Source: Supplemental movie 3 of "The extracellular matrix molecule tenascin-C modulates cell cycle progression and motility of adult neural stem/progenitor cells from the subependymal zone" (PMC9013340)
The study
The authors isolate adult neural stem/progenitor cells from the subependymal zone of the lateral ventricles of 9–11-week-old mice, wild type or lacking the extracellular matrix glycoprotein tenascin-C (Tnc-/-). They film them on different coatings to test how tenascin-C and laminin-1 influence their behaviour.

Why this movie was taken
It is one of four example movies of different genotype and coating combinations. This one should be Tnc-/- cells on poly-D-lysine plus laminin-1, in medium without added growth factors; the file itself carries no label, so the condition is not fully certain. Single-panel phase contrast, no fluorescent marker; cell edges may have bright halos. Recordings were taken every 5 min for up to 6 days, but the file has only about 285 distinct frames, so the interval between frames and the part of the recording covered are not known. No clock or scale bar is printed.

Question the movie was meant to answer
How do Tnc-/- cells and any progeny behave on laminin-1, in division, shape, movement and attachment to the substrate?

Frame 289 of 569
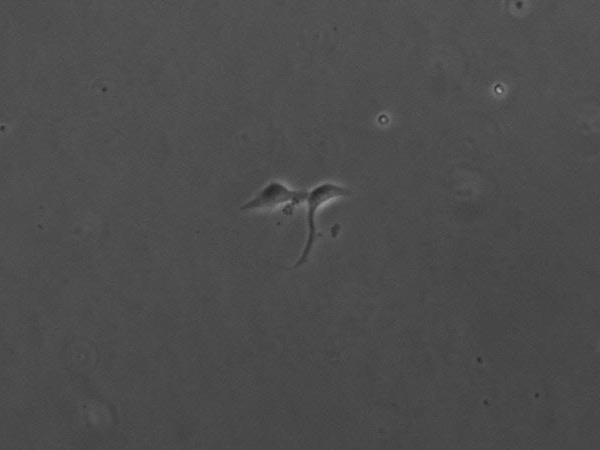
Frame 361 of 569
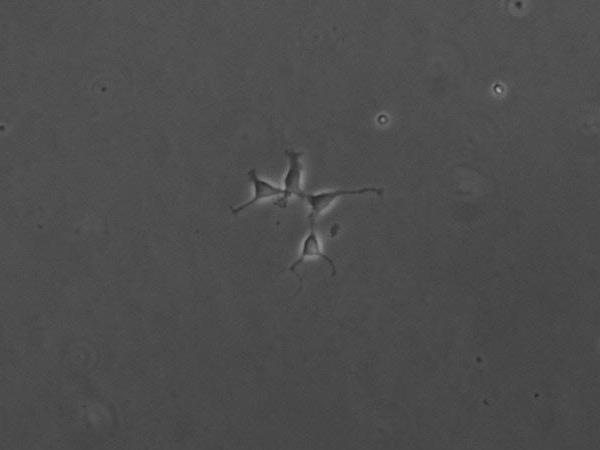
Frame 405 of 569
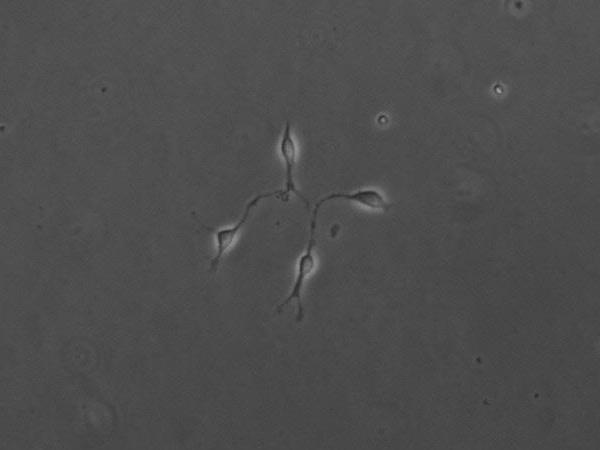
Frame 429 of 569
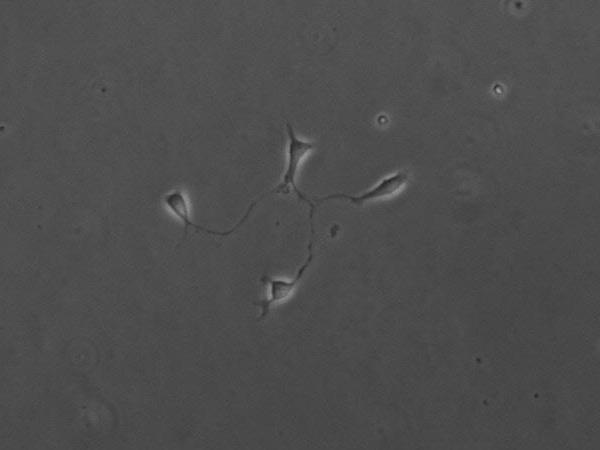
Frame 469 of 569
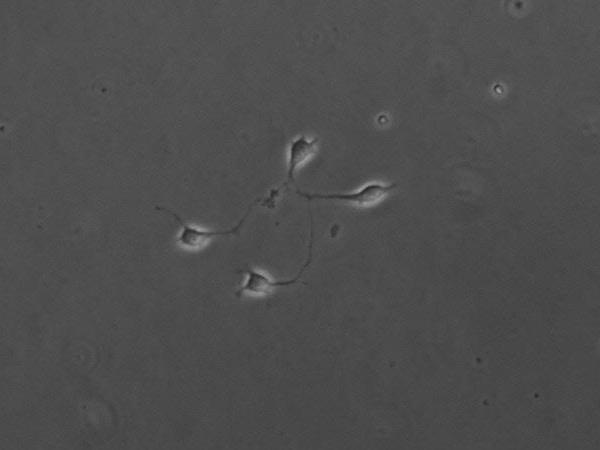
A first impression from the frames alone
Each granddaughter receives one arm, so the mothers' arm layout prefigures the clone's dispersal. Just before the second division each daughter has two main arms, four in all (341). After division each granddaughter sits on one of them (358-361), and by 374-405 the cells leave in four well-separated directions close to those arms. The cleavage therefore appears to separate arms between sisters. The founder, with three arms, gave one to one daughter and two to the other (211-228). Spindle orientation by retraction fibres is known in other cells. The further inference is that division shares out ready-made migration routes and so spaces sisters apart without requiring repulsion. The notes cover regrowth, but not this one-arm-per-cell sharing.

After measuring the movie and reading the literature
Sister cells regrow along separate maternal arms
In two filmed clones of branched mouse brain stem cells, dividing cells round up and the two sisters then grow back along different arms of their mother's former outline, but this does not reliably decide where they later travel.

What the evidence lacks comes first: no arm was cut, no fibre is visible, and only two clones could be measured. Cause and mechanism are therefore untested. One test of the wider claim came out against it.

The observation itself is real. The founder has three arms at frame 213, rounds at 217, cleaves at 219, and by 221-229 one arm lies with the left daughter and two with the right. At 341 each daughter has two main arms. Both round and divide, and by 353-359 four cells each occupy a different former arm position. M2, legend Tnc-/- on poly-D-lysine, does the same: 4 of 4 granddaughters. All 8 divisions I marked split the arms.

With debris masked, arms at 341 overlap those at 357 four times better than the median rotated copy (5.02 against 1.22, rank 1 of 72); an early frame does not. The arms disappear at full rounding, so the cells regrow along old paths rather than keep an arm. I infer thin retraction fibres or residual adhesions. Cleavage axes lean toward the line joining the arms, 21 deg on average against 45 by chance, but 2 of 8 missed by about 40 deg, and random axes would split all 8 with probability about 0.14. The one-arm state is brief, with extra arms by 359-361.

The further inference, that arm sharing pre-plans dispersal without repulsion, holds poorly. In this clone the maternal arm predicts heading to 23 deg, against 56 for leaving the sister and 38 for leaving the clone centre (n=4). In M2 leaving the clone centre does slightly better than the arm (26 against 31), and pooled the arm wins in only 4 of 8 cells. In the third round the bottom sisters stay touching for about 50 frames and a left cell walks back toward its cousins. In M2 1 of 4 granddaughters travels far along its arm; M1 stays a clump.

The paper's figures from this experiment and movie legends cover lineage, cycle length, branched late dividers and track lengths, not this. The rule is known: daughters re-spread along retraction fibres into the mother's footprint. Human neuroepithelial cells, by contrast, often regrow processes elsewhere. What remains is a neural example with sisters taking different arms, counted in two clones: a new case of a known kind.

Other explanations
1. Spreading away from the clone centre (crowding). FOR: pooled deviation 32 deg, statistically no worse than the arm's 27; better than the arm in M2, and in 4 of 8 cells overall. AGAINST: worse in this movie (38 vs 23). Not excluded for headings: about 40%.
2. Repulsion straight from the sister. FOR: sisters start apart. AGAINST: pooled deviation 54 deg, arm better in 6 of 8; later sisters stay in contact. As sole cause about 10%.
3. Geometry alone for the one-arm-each split. FOR: random axes split all 8 with probability about 0.14. AGAINST: axis deviation 21 vs 45 deg, but divisions are related. About 40% that no active orientation is needed for the sharing.
4. Fixed substrate tracks independent of the mother. FOR: would give retracing. AGAINST: arm positions change during the cycle. About 7%.
5. Artefact (drift, debris, repeated frames). Shift under 1 px, no adjacent duplicates by the test used, debris masked. Under 3%.

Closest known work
Nearest: PMC7614879 (opened in passages): retraction fibres guide spindle position and give a memory of interphase shape; daughters re-spread into the mother's footprint (MCF10A, citing HeLa work). SAME: retracing and axis bias. LEFT AS NEW: only the description in multi-armed adult neural progenitors that sisters regrow from different arms (8 of 8 marked divisions, two clones).
PMC7619237 (opened in passages): interphase shape sets mode and symmetry of division; elongated cells keep protrusions. SAME: maternal shape instructs daughters. DIFFERS: that mode avoids rounding; here cells round fully; concerns size and fate.
PMC5290330 (opened in passages): human neuroepithelial daughters each regrow a basal process, often at a new position. DIFFERS: here the old path is retraced.
Search openings only: PMC6597755, PMC9106588, PMC4779908.
Checks returned no paper whose opening reports arm sharing linked to clone dispersal; the searches were limited.

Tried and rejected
First overlap test gave rank 1 in every case because static debris and the body halo were in the mask; rerun with debris masked and a negative control. Rounded-frame scores (217, 349) are only modestly above background and no fibres show at high gain, so seeing fibres is not claimed. Two intended negative controls (477 vs 405, 483 vs 411) were not true negatives because the cell already had that arm. The M2 heading test was added last and weakened the heading claim; small displacements make it noisy (jitter 5-95%: arm 20-61, sister 43-84, centre 18-63 deg). Automatic rounding detection only supported division times. M4 too clustered. M2's founder had no clear arms. M2 and M1 third-round divisions were not scored.

